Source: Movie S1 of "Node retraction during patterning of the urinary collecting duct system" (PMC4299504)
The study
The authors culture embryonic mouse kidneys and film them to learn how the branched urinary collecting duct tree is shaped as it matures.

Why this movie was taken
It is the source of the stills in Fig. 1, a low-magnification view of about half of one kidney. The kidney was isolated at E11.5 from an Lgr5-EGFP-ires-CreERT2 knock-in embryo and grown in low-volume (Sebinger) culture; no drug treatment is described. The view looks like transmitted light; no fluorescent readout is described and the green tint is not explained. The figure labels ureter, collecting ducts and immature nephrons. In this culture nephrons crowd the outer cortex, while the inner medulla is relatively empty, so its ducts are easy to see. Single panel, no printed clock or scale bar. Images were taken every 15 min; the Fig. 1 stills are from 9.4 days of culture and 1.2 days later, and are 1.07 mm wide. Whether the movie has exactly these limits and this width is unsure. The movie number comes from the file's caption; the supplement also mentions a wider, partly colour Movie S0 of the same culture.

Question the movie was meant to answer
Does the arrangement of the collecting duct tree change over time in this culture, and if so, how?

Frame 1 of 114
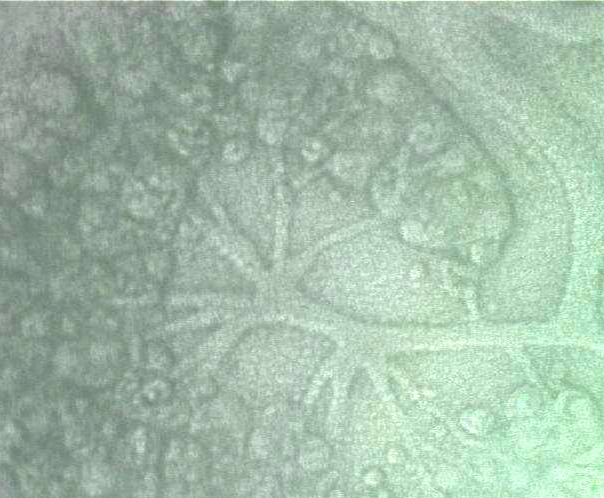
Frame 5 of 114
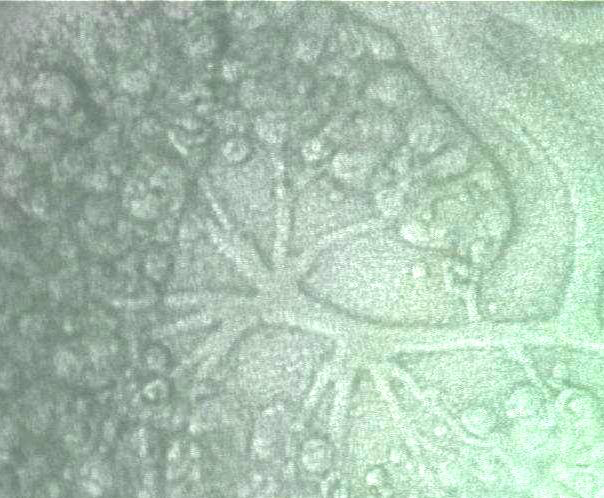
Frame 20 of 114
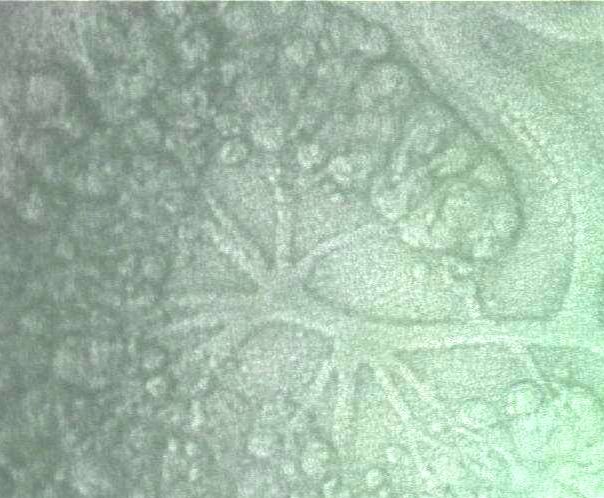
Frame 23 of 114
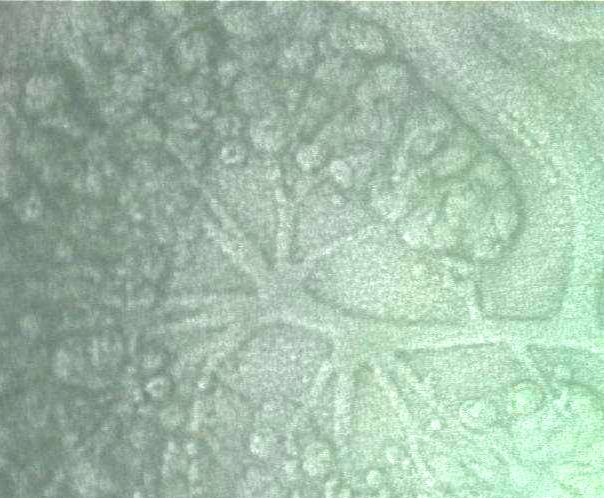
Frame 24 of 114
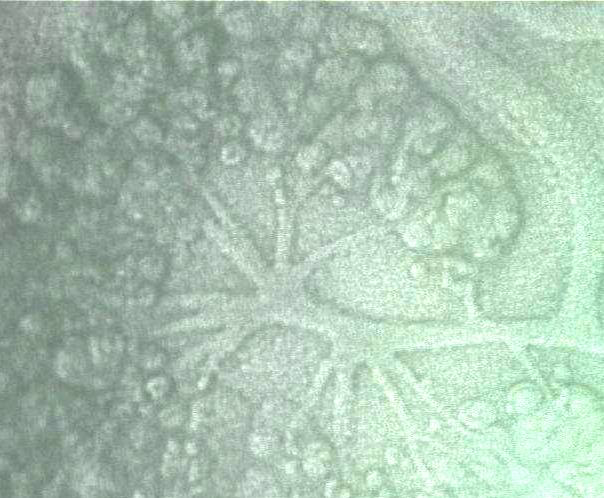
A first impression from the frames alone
A fork travels hubward along its own duct, turning a long-stemmed Y into a V. Seen: in frame 1 the duct is one stem that forks near the nephrons. By frames 39-49 the crotch lies inside a bright bead on one limb. By frames 64-76 the fork is a clear V, and at the end the limbs spread almost from the hub. The hub notches move much less, so culture drift does not explain it. Inference: stem epithelium is converted into two limbs, which could generate a many-ducted hub from earlier bifurcations. Established knowledge: repeated tip bifurcation alone mostly leaves two-daughter nodes. This directly answers the movie's question, but it rests on one fully convincing node.

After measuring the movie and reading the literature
Kidney duct fork slides toward the kidney's centre
In a cultured mouse kidney, the point where one urine duct splits in two creeps toward the kidney's centre over about a day, turning a Y into a V; this is what the source paper reports, for this same fork, but why it moves is still untested.

First, what could not be tested: no cells are marked and there is no depth, so the mechanism is open, and the one independent kidney (S5) was viewed but not tracked. The one mechanism test that could be run here came out against the first reader's inference.

A mature kidney's collecting ducts run side by side and meet near the pelvis, although they arise as a widely forked tree. The first reader saw a fork creep toward the hub and proposed that stem wall becomes two limbs.

The movement is real in 2 of 2 forks tracked in one kidney. The reported fork moves from about row 204 to row 232, near 50 um in 25 h if the stated width applies. A bead on its left limb shifts only about 5 px and the hub notches move less than the fork, so culture drift is not the cause. The neighbouring upper-left fork moves about 16 px hubward by frame 69, after which its tracker fails, although the eye still follows it. The earliest position of the first fork is uncertain because its second limb is faint. The fork is already past the bead by frames 39-49, and a short stem survives at the end.

The inferred cause is weaker. If a standing stem were simply split lengthwise, its texture should stay put. Instead, below the fork it moves hubward at 0.23-0.35 px per frame, close to the fork's 0.24, while the limb by the bead moves 0.03-0.07. That favours stem tissue travelling into the hub while limbs lengthen. The still bead had seemed to favour splitting; I no longer rely on it. This rests on one stem, texture is not cells, and a moving funnel shape could imitate flow. Overlap of two ducts in depth is unlikely but not excluded.

The finding itself is the headline of the source paper. Its abstract describes the Y becoming a V; Fig. 2 draws this fork as node i; the supplement names its stem internode 7 and plots a fall to about 0.74, near my 0.67; the annotated movie rings it. The authors count at least nine moving nodes and also some that did not move. In another kidney they plot four internodes shortening and one lengthening, and they model the developmental consequence. They leave the mechanism open and warn of culture effects. S0 and S2 are the same recording and add no repeat.

So the observation is sound and already published from this movie. What is left is a tentative hint about tissue flow that needs marked cells in 3D.

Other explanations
1. Lengthwise splitting of a standing stem (the first reader's idea): about 25%. For: bead stays about 75-77 px from the left notch while the fork passes it. Against: stem texture moves with the fork, and the bead may not belong to the stem wall. 
2. Two ducts overlapping in depth and separating: about 7%. Against: steady advance and gradual stem broadening, about 32 to 38-43 px at row 240. Not excluded: overlap along z would not show in width. 
3. Drift, focus or lighting: about 2%. Against: nearby marks move differently. 
4. Hub swelling outward: about 10% as main cause. Against: notches move hubward. For: the authors show broadening of other ducts. 
5. Pillar splitting as in blood vessels: about 5%; no pillar seen in the averages, nor by the authors. 
Mechanisms can coexist with node movement, so the numbers do not sum to one.

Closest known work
PMC4299504 (opened): same movie, same fork, same conclusion. It leaves the mechanism open and has no marks along the duct. Left as new: only a tentative, one-stem texture measurement. PMC4448276 (not opened, search result only): tip self-avoidance in the collecting duct tree, a different process. PMC8669669 (not opened): blood-vessel remodelling. Djonov et al. 2002 (not opened, as cited in the source paper): vascular branch points move by pillar splitting. Six searches showed no other report of collecting duct node retraction in titles or openings.

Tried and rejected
My earlier reading, that the still bead favoured lengthwise splitting, is withdrawn: stem texture moves with the fork. First crotch tracker replaced. Region-by-region phase correlation gave different drifts, so no global correction was used. Stem width did not decide on overlap. The fork 2 tracker failed after about frame 69. The ringed slit in S0 was viewed but not counted, direction unclear. The synthetic test used milder conditions than the real tissue (r about 0.98 against 0.8-0.9), so it checks only scale and bias.

